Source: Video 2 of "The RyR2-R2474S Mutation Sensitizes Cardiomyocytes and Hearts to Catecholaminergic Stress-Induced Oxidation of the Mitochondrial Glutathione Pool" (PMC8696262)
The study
The authors use mice carrying one copy of the RyR2-R2474S mutation, in a calcium release channel of heart muscle, which models an inherited stress-induced arrhythmia (CPVT). They test how beating and β-adrenergic stimulation affect the glutathione redox state of mitochondria in isolated heart cells and whole hearts.

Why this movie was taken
It is the mutant half of a pair; Video 1 shows control hearts with normal RyR2. An isolated, spontaneously beating heart, perfused through the aorta at 37°C, expresses the sensor mito-Grx1-roGFP2 in the mitochondria of its muscle cells. Each image is a colour-coded ratio of emission excited at 385 nm and 475 nm; the ratio rises as the sensor is oxidised. The text gives no colour scale. Single view of the heart surface. Sequence: baseline, isoproterenol (33 nM, β-adrenergic stimulant), H2O2 (200 µM, oxidant), then DTT (4 mM, reductant), the last two for calibration. A printed label reads DTT in the last frame. Ratio images were acquired at 0.1 Hz (one per 10 s); whether every one is a movie frame is not stated. Caption scale bar 5 mm.

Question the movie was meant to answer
Does the mitochondrial redox signal of the mutant heart change with each treatment, and if so in which direction, how much and where?

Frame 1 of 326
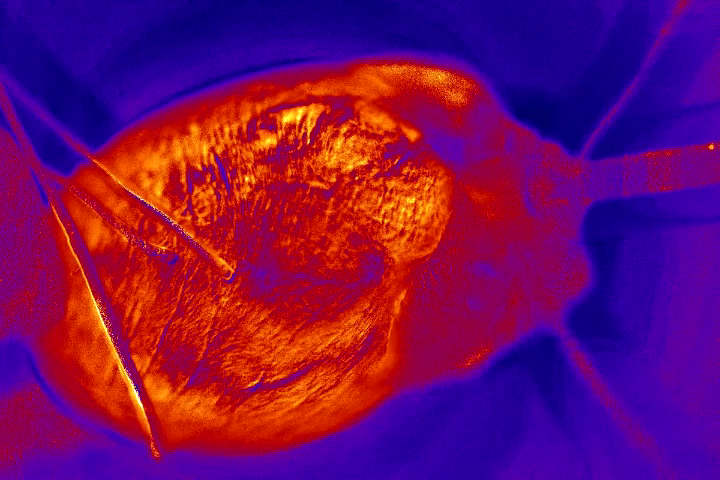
This mouse heart is kept alive by perfusion through its aorta, and the oxygen and fuel reaching its muscle cells support spontaneous beating. In each cell, RyR2 releases calcium from the sarcoplasmic reticulum to trigger contraction. Mitochondria supply the ATP, and the calcium they take up speeds the dehydrogenases that make NADH and help sustain NADPH. NADPH keeps matrix glutathione reduced, while peroxide derived from the respiratory chain oxidises it. Grx1 equilibrates roGFP2 with this glutathione pool, so the ratio reports the balance.

R2474S channels are known to leak calcium under β-adrenergic drive. Isoproterenol will test whether extra work and leak push the pool toward oxidation, or whether NADPH supply keeps up or even wins. H2O2 and DTT will then mark the sensor's oxidised and reduced limits.

The heart is presumably at baseline. The ventricular muscle gives an intermediate-to-high ratio, with lower values over the base near the cannula and in a mid-ventricular patch. Without a scale or the calibration limits, this cannot yet be called oxidised or reduced. The lower regions may reflect weaker sensor signal, fat or vessels rather than reduced mitochondria. The fine ridged texture probably comes from beating between the two excitations, so broad regional shifts will be more trustworthy.

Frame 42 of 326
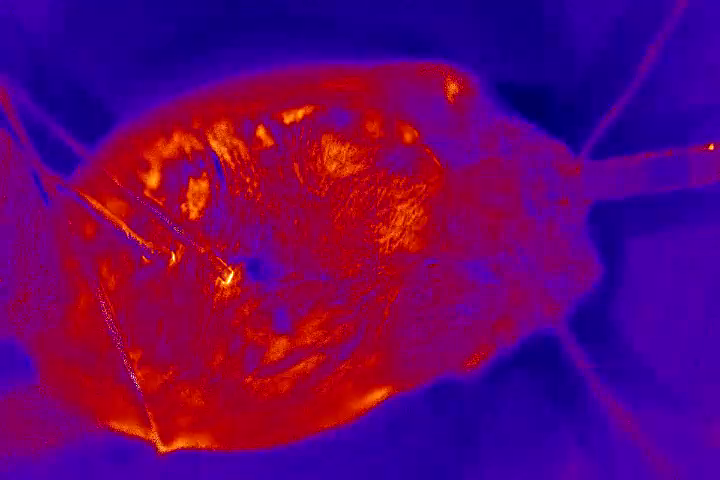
The ventricular muscle's mitochondrial glutathione pool appears to have become more reduced. The ratio is still high at frame 15, falls across most of the wall by about frame 28, and stays low through frame 42. The surrounding bath ends near its starting level, so a lasting illumination shift is unlikely, although frame 28 itself has a transient background rise.

No drug label is visible, so isoproterenol cannot be confirmed. If it has arrived, the direction argues against net oxidation: β-adrenergic calcium entry into mitochondria could stimulate dehydrogenases and raise NADPH supply faster than peroxide consumes it. If this is still baseline, the muscle may be recovering as perfusion settles. NADH autofluorescence, also excited near 385 nm, could contribute if NADH falls.

Discrete islands in the ventricular wall keep a higher ratio. They may be less well perfused or differ in sensor signal; the movie cannot separate these. The base changes less, consistent with little sensor-bearing muscle there.

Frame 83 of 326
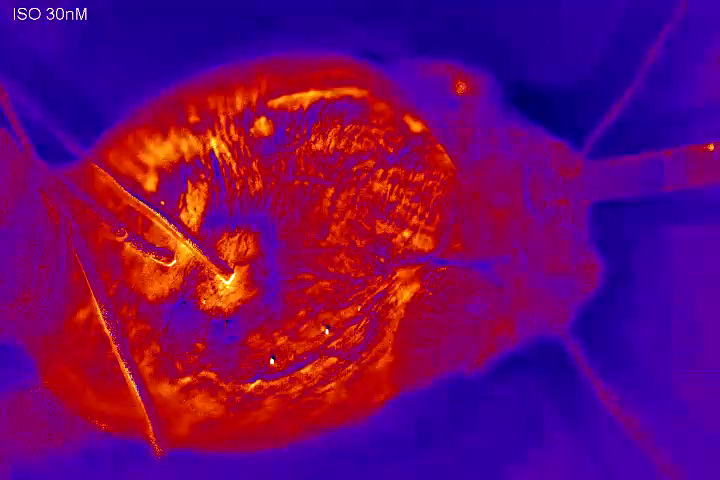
The mutant heart's mitochondria become modestly more oxidised, on the sensor's reading, at about the time isoproterenol is labelled. After brief flickers at 47–49, the central wall holds a flat ratio from 50 to 64, then climbs from 65. It stands about 15% higher on the colour scale by 70–74, when motion texture is slight, peaks at 76–78 and is still about 10% above its earlier level at 83. The bath ends where it began.

The ISO label first appears at 70, about five frames into the rise. Label timing need not match drug arrival, so isoproterenol is possible but unproven. Extra work and RyR2 leak could raise peroxide slightly faster than NADPH removes it; the rise at 76–78 comes with coarse ridges from a moving wall, so its peak is less trustworthy.

The clearest change is local. Muscle around both wire tips brightens from about 64, and beside the lower tip the ratio roughly doubles by 80–84, including in still frames. A low ring forms around these patches. Contact injury or poor perfusion could make this muscle oxidise more readily under extra demand, though altered sensor signal is possible. The base changes little.

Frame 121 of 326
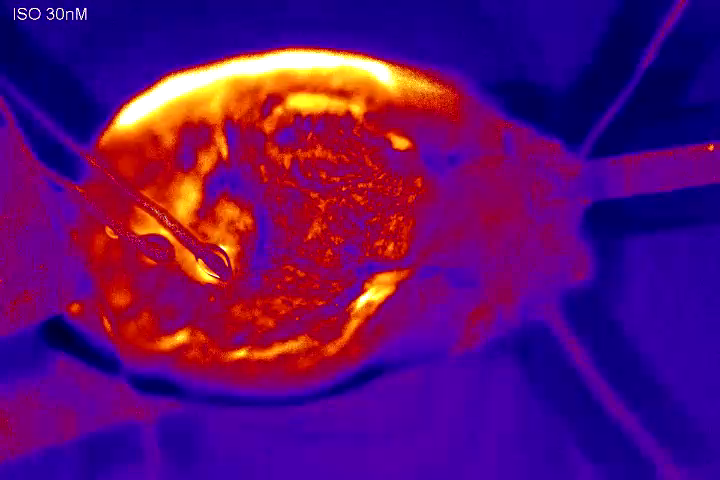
The mutant heart keeps most of its small early rise in mitochondrial ratio, then loses it as the ventricle draws in. From frame 83 to 111 the central wall wanders around a level roughly 10–15% above that of frames 50–64. By 114–119 it has fallen back to slightly below that earlier level. So isoproterenol, if it caused the rise, did not hold the pool oxidised; NADPH supply may have caught up with peroxide, although the muscle also changed position.

The apex and lower wall pull inward from about 111, and the outline is visibly smaller by 115. Emptier, more strongly contracting chambers would fit, as would contracture or slipping of the supports.

The wall also begins to swing. The rim at the top of the range lies on the lower margin at 113, the upper at 116–119, the lower at 120 and the upper again at 121, each time facing a dark rim across the heart. Glutathione would not oxidise and recover on opposite edges this way. Muscle displaced between the two excitations explains the rims, so they are neither local oxidation nor early H2O2. The patches at the wire tips and the low ring around them persist throughout.

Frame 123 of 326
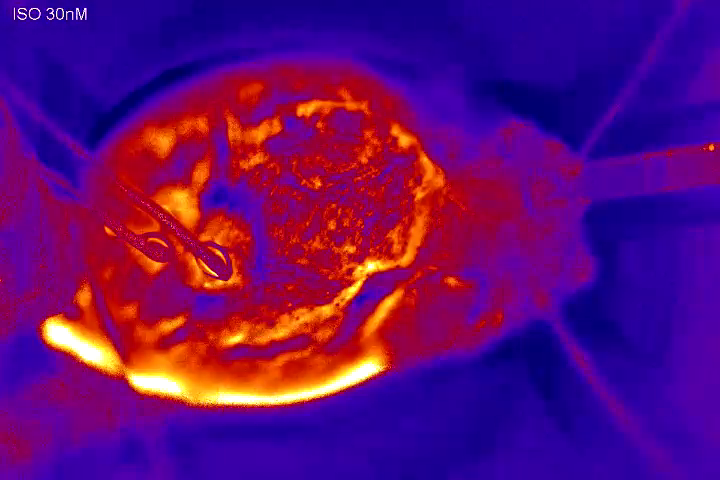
The mutant heart keeps swinging within its supports as it beats under isoproterenol, while the glutathione balance in its mitochondria stays about where it was. The upper margin keeps its extreme ratio through frame 122, then loses it within one frame, as the lower margin turns from dark to the top of the range. This is the same swap seen at 119–120. Grx1 and glutathione would be unlikely to reduce one edge and oxidise the opposite edge so abruptly; muscle occupying different positions during the two excitations explains it, and reversed displacement reverses the rims.

The high band at the ventricle's basal border returns with the lower rim, as it did at 113 and 120, so it too marks a moving edge. The central wall shows mainly shifting fine texture and a small step that follows the swing, with no sustained isoproterenol response. The swing fits forceful contraction, but frames this sparse cannot show whether the rhythm is regular or arrhythmic.

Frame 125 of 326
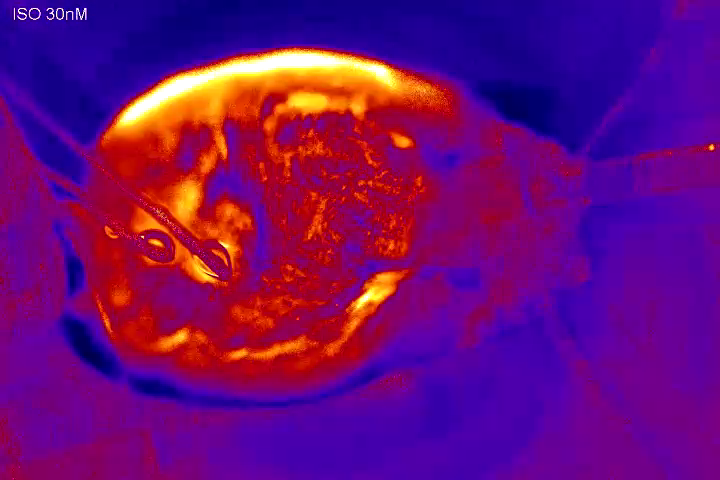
The mutant heart is still swinging with its beat under isoproterenol, and its mitochondria show no net change in glutathione balance. Muscle position barely differs between frames 123 and 124. By 125 the rims have swapped back: the upper margin is again at the top of the range, the lower margin is dark, and the high band along the ventricle's basal border has largely gone. A glutathione pool would not be expected to oxidise and recover on opposite edges in such quick alternation, so this return strengthens the motion explanation and supports reading the basal band as a moving edge. The camera probably catches different phases of the beat, though that cannot reveal whether the rhythm is arrhythmic.

The high islands beside the wire and the low mid-ventricular strip survive both swings. They are therefore more likely to be stable regional differences in redox state, sensor signal or tissue than products of motion. The central wall steps back to its level at 121 as the rims reverse, so its small change at 123–124 also followed position and not redox chemistry.

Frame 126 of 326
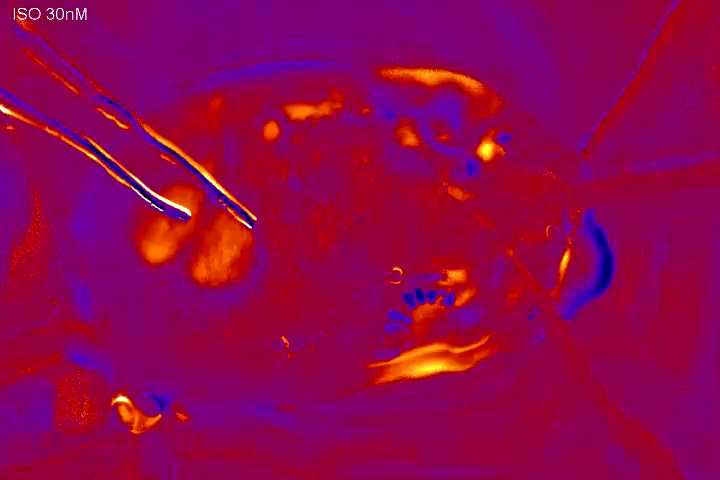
The mutant heart's muscle probably has not changed its glutathione balance here; the measurement has been disturbed. The central wall keeps almost exactly its ratio from frame 125, while the cell-free bath rises in one frame until it nearly matches the muscle. The contrast between heart and surroundings therefore vanishes because the bath brightens, not because the mitochondria become reduced. The bright rim goes and the high islands flatten at the same time, and pale and dark lines run along the wires, which have moved. Someone is probably repositioning the heart or wires, with stray light entering both measurements. ISO is still printed.

Two rounded patches beside the wire tips stay above the surrounding muscle, roughly where the wire loops rested before. Their survival with the wires displaced suggests that they belong to the tissue. Pressure there may have injured or under-perfused the muscle and left it more oxidised, though altered sensor signal or autofluorescence could do the same.

The low mid-ventricular strip has almost vanished, as expected if added light lifts low-ratio areas toward the rest of the field.

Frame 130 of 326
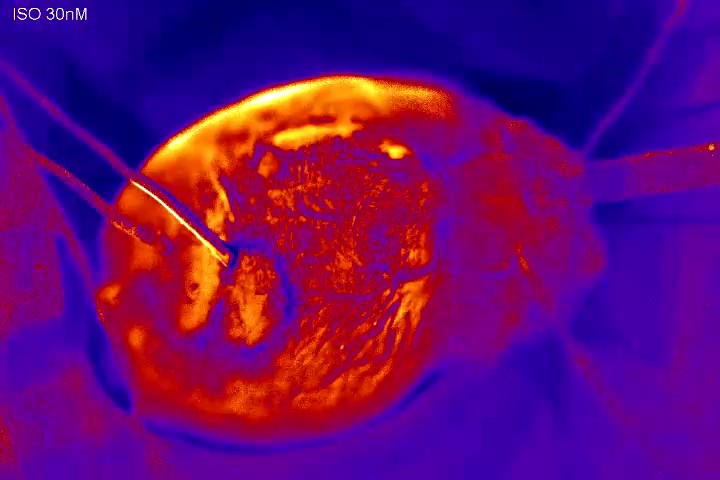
The mutant heart's mitochondria show an apparent glutathione balance much like the one before the disturbance, with no sustained oxidation under isoproterenol. In frames 126 and 127 the muscle and the cell-free bath have nearly the same ratio while the wires move; by 128 the bath is low again, while the central wall has hardly changed. Stray light entering both measurements during repositioning probably caused the loss of contrast. The heart now rests in a slightly different position.

The two high patches shift with the muscle as the wires move away and persist afterward, so they belong to the tissue. Contact injury or local underperfusion could leave them oxidised, but altered sensor signal or autofluorescence remains possible. The low band curving around them is visible again, so its near-disappearance was part of the disturbance.

The beating heart is swinging again: the high margin is lower at frame 129 and upper at 130. That rim is not local oxidation, and the central wall stays intermediate.

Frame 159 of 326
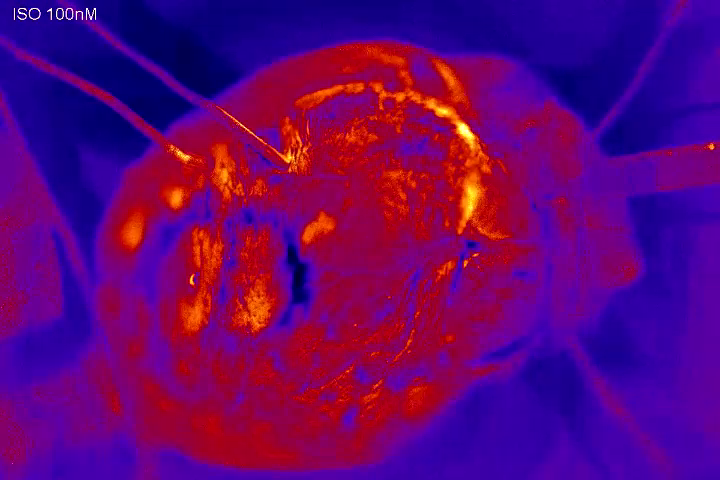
The mutant heart's mitochondrial glutathione now appears more reduced, and its wall has probably relaxed or distended. Between frames 140 and 149, the ratio falls across most of the ventricular muscle while the bath barely changes, and it stays low through 159. The central wall loses roughly a tenth of its value on the colour scale, and the calmer wall makes this fall easier to trust than earlier swings. It begins under 30 nM isoproterenol, before the 100 nM label appears at frame 154, so the higher dose did not start it and has not clearly deepened it.

Calcium-stimulated dehydrogenases may be raising NADPH supply above peroxide production. However, the similar pre-drug fall, changed autofluorescence or shifted tissue position could also explain it.

The outline enlarges as the opposing rims fade and central ridges soften, suggesting less displacement between excitations, perhaps from weaker contraction or greater filling. The two high patches persist beside a darker cleft. A narrow high arc at the basal border by 159 could be renewed edge movement, so it is poor evidence for local oxidation.

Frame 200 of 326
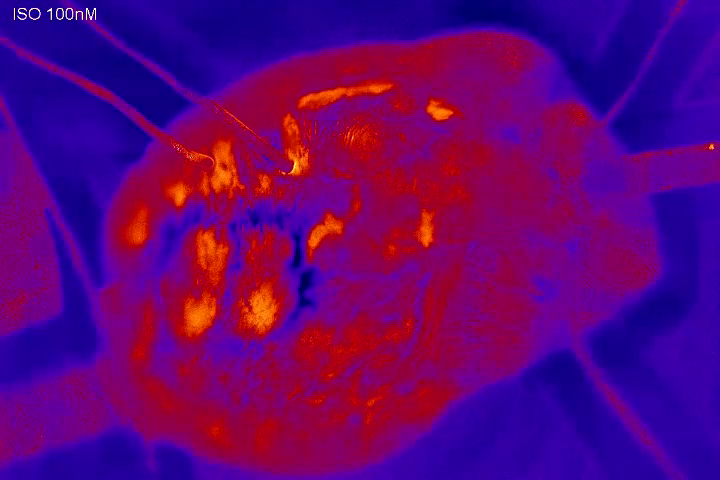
The mutant heart's mitochondria still show no sustained oxidation, now well into the 100 nM isoproterenol period. Between the islands, the central wall drifts only slightly below its level at frame 159 while the bath ends about where it began. NADPH supply is probably matching or slightly exceeding peroxide production, though without calibration a small shift could be missed.

The basal arc comes and goes: it is strong at 159, gone at 162, back at 166, gone at 168, strong again at 170 and 177, and gone by 179. Such switching fits a moving edge and not glutathione chemistry. Compact patches left near its path, steady from 186, probably belong to the tissue.

The heart is still moving through 186, because the paired high and low lines along the wire reverse between 174 and 179 and again by 186. By 200 those lines and the coarse wall ridges have largely gone, and the upper shoulder of the base bulges outward. Weaker beating with a fuller, distended chamber would fit, as would repositioning or two excitations caught at similar beat phases. The apical islands persist despite this quieter motion, so they are unlikely to be motion artefacts.

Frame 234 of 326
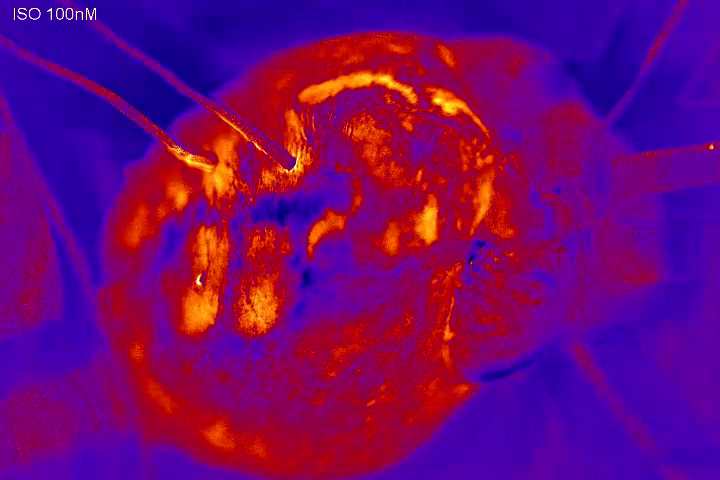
Parts of the mutant heart's wall now show a higher mitochondrial redox ratio late in 100 nM isoproterenol, consistent with patchy oxidation. Most of the rise falls between frames 211 and 217 and lasts through 234: existing islands intensify and spread, new patches appear along the outer wall, and the dark cleft shrinks. Peroxide from work and RyR2 leak may locally be outrunning NADPH supply, especially where muscle is injured or poorly perfused. Early H2O2 is possible, but its label is absent and much of the central wall between islands changes little, so my "no sustained oxidation" reading is weakened only regionally.

Motion is again a strong competitor. Paired lines return along the wires by 211, then the basal arc rebuilds and a dark crescent appears at its lower end by 228, while the ventricle–base boundary sharpens. The muscle probably contracts more strongly again, or is caught at mismatched beat phases. The arc is poor redox evidence; the broader island rise is better, though the bath also brightens slightly by 234.

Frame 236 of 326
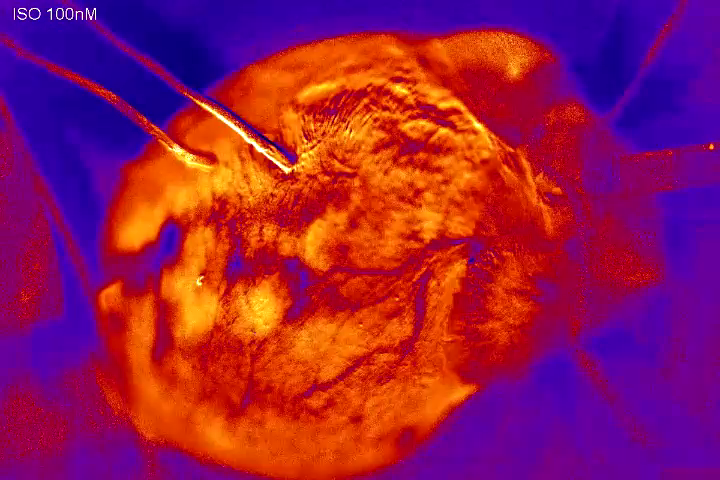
The mutant heart's muscle mitochondria are now undergoing what looks like broad, rapid glutathione oxidation. By frame 235 the ratio climbs around the existing islands, along the outer wall and in the previously quiet central wall; by 236 nearly the whole ventricle and the upper bulge of the base are high, while the bath changes far less. Edge motion or stray light would not produce this pattern, although paired lines along the wire show that some motion persists.

ISO 100 nM is still printed, but the speed and breadth suggest that H2O2 has arrived through the coronaries ahead of its label. Peroxide would drive matrix glutathione to GSSG, which Grx1 relays to roGFP2. A sudden isoproterenol-driven failure of NADPH supply is possible but less likely.

Low branching lines now stand out, probably coronary vessels lacking sensor-bearing muscle. The cleft and a notch near the apex lag, perhaps through poor perfusion or weak sensor signal. Persistence remains to be seen.

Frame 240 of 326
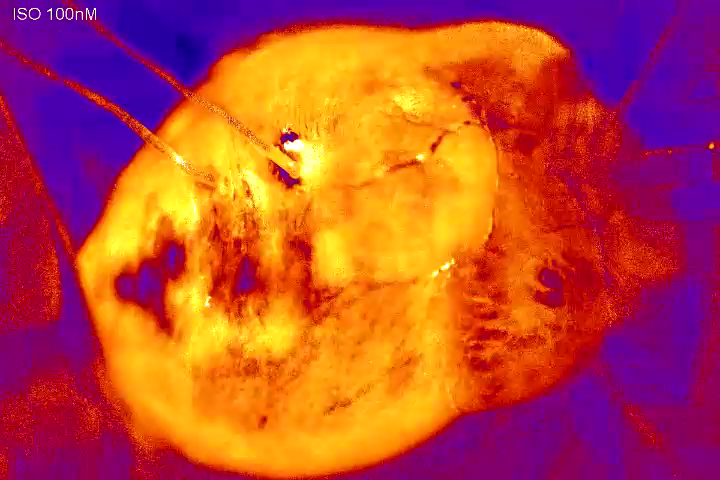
The mutant heart's muscle mitochondria keep oxidising their glutathione, so the broad rise was no passing swing. The ratio climbs more slowly across the ventricle from 236 to 239, then steps up sharply at 240 and spreads into the base, while the bath changes far less. Peroxide is probably overwhelming NADPH-dependent reduction, and H2O2 delivered ahead of its label remains the best guess, as ISO 100 nM is still printed. A bubble-like body at the upper wire tip at 240 would also fit peroxide reaching tissue that splits it into oxygen, though one body is weak evidence.

The muscle seems to be losing strong contraction: the paired lines along the wire reverse at 238, then fade with the wall ridges and basal arc by 240. Oxidant-impaired contraction could explain this, but repositioning or matched beat phases could contribute. The upper wall stands farther out in frame 240 alone, which is too brief to show lasting distension.

The apical notch and a mid-wall patch stay low, perhaps poorly perfused or sensor-poor. The lower branching lines fade, but another across the upper wall becomes distinct at 239–240 as the ridges go. It branches like a surface vessel, although furrows cannot be excluded.

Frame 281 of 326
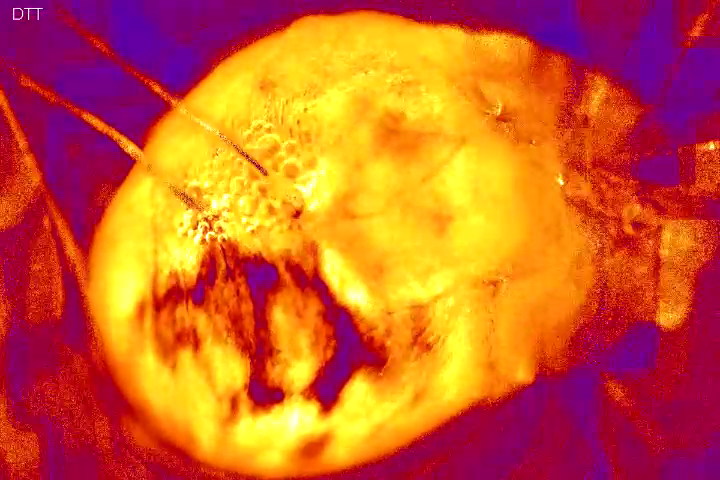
The mutant heart's muscle mitochondria move closer to full glutathione oxidation under H2O2. The central wall first slips back by about an eighth between frames 240 and 245, after its one-frame surge, then climbs slowly through 281 as high values spread across the base. The H2O2 label appears at 244, after the main rise, so early arrival is a likelier cause than isoproterenol. DTT is labelled at 281, but the muscle is at its highest yet, so the reductant has not visibly acted. A gradual bath rise may add to the last part.

Round, bubble-like bodies multiply. One stays at the upper wire tip from 241, others pass over the base from 244, and clusters build near both wire tips from about 254. Those at the basal border come and go and are absent by 267. They are probably oxygen from catalase in tissue or residual blood splitting H2O2, though gas from the perfusate is possible.

Dark branching lines are sharp again at 241–248 in stable places, strengthening a coronary-vessel reading. The apical notch partly fills in, while bands around a mid-ventricular island deepen to bath level. Poor peroxide delivery or little usable sensor signal fits better than protected mitochondria. Stable outlines and missing coarse ridges suggest weak or arrested contraction.

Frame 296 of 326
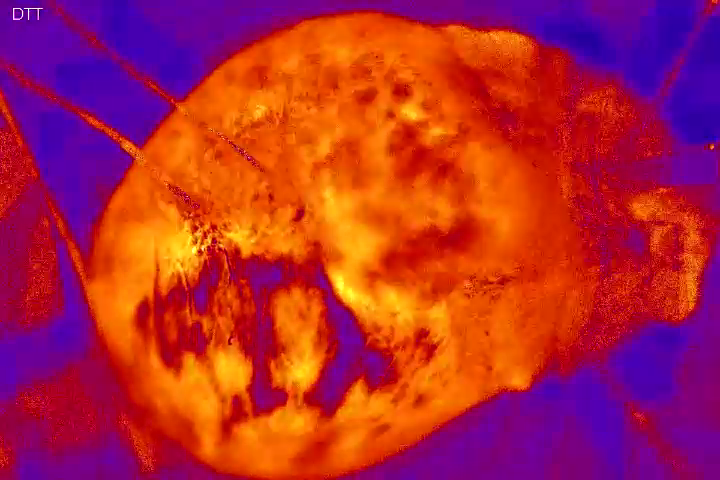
The mutant heart's muscle mitochondria are now being reduced by DTT. Their ratio hardly changes through 286, slips slightly by 291, then drops clearly at 293 and further by 296, over the ventricle and base. The bath also darkens, but less, so background explains only part of the fall. DTT crosses membranes and can reduce both glutathione disulfide and roGFP2's own disulfide, so this marks the sensor's range rather than recovery of NADPH supply. The reductant limit is not yet reached.

Reduction is patchy: spots in the central wall fall furthest, while the island between the low bands and muscle beside the wire tips stay higher, probably because coronary delivery there is poor. The bands themselves remain at bath level, which favours little usable sensor signal.

A bubble cluster near the lower basal wall appears at 283 and is gone by 286, and those around the wire tips largely clear between 291 and 296. Loss of H2O2 would stop oxygen formation, supporting the catalase reading, although flow could have dislodged them. The outline stays stable, with no sign of beating returning.

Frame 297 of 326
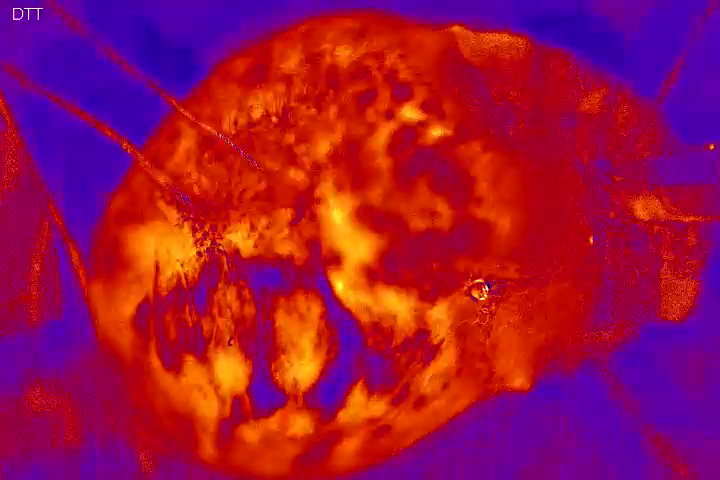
DTT is now reducing the sensor across most of the mutant heart's muscle, and the fall has accelerated sharply. Between these two consecutive frames the ratio drops over nearly the whole ventricle and into the base, while the bath falls only a little, so background cannot explain the step.

The central-wall spots that were lowest at 296 deepen, widen and partly merge, approaching the bath's level. That is the pattern expected if DTT enters through better-perfused coronary territories and then spreads through the muscle. The muscle bordering the low bands, the island between them, the areas beside the wire tips and two small upper patches stay high. Late drug arrival fits a poorly perfused or injured wall there, though the tissue's earlier high ratio could still have other causes. The low bands do not respond, again suggesting little usable sensor.

A new round, bubble-like body sits near the basal border, so bubbles have not ended with H2O2 washout; this weakens my inference from their clearing that the gas was catalase-made oxygen. The outline is steady.

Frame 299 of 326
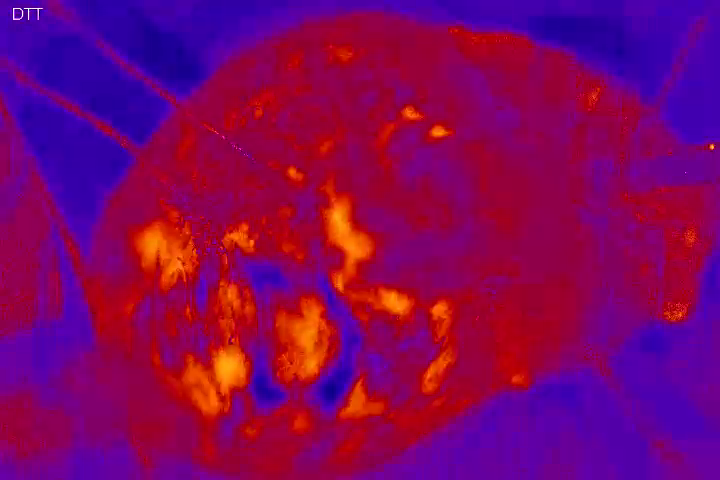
DTT has now reduced the sensor through most of the mutant heart's wall. The ratio keeps falling over both frames, in steps of similar size across the central wall, outer wall and base, and by 299 much of the muscle stands only modestly above the bath. The bath falls far less. The central and outer wall have come down to about their level late under isoproterenol, so the sensor has now lost what H2O2 added. Whether it can go lower, and so whether it was partly oxidised under isoproterenol, still needs a plateau.

The remaining high areas shrink mainly from their margins while their cores stay high: the strip beside the low bands, the island between them, the muscle near the wire tips and two small upper patches. DTT probably diffuses into them from better-perfused neighbours, strengthening the poor-delivery reading, although locally abnormal sensor signal remains possible.

The low bands also darken by 299, so my statement that they do not respond was too firm; weak sensor or background could explain it. The bubble near the basal border is gone by 298, and no beating is evident.

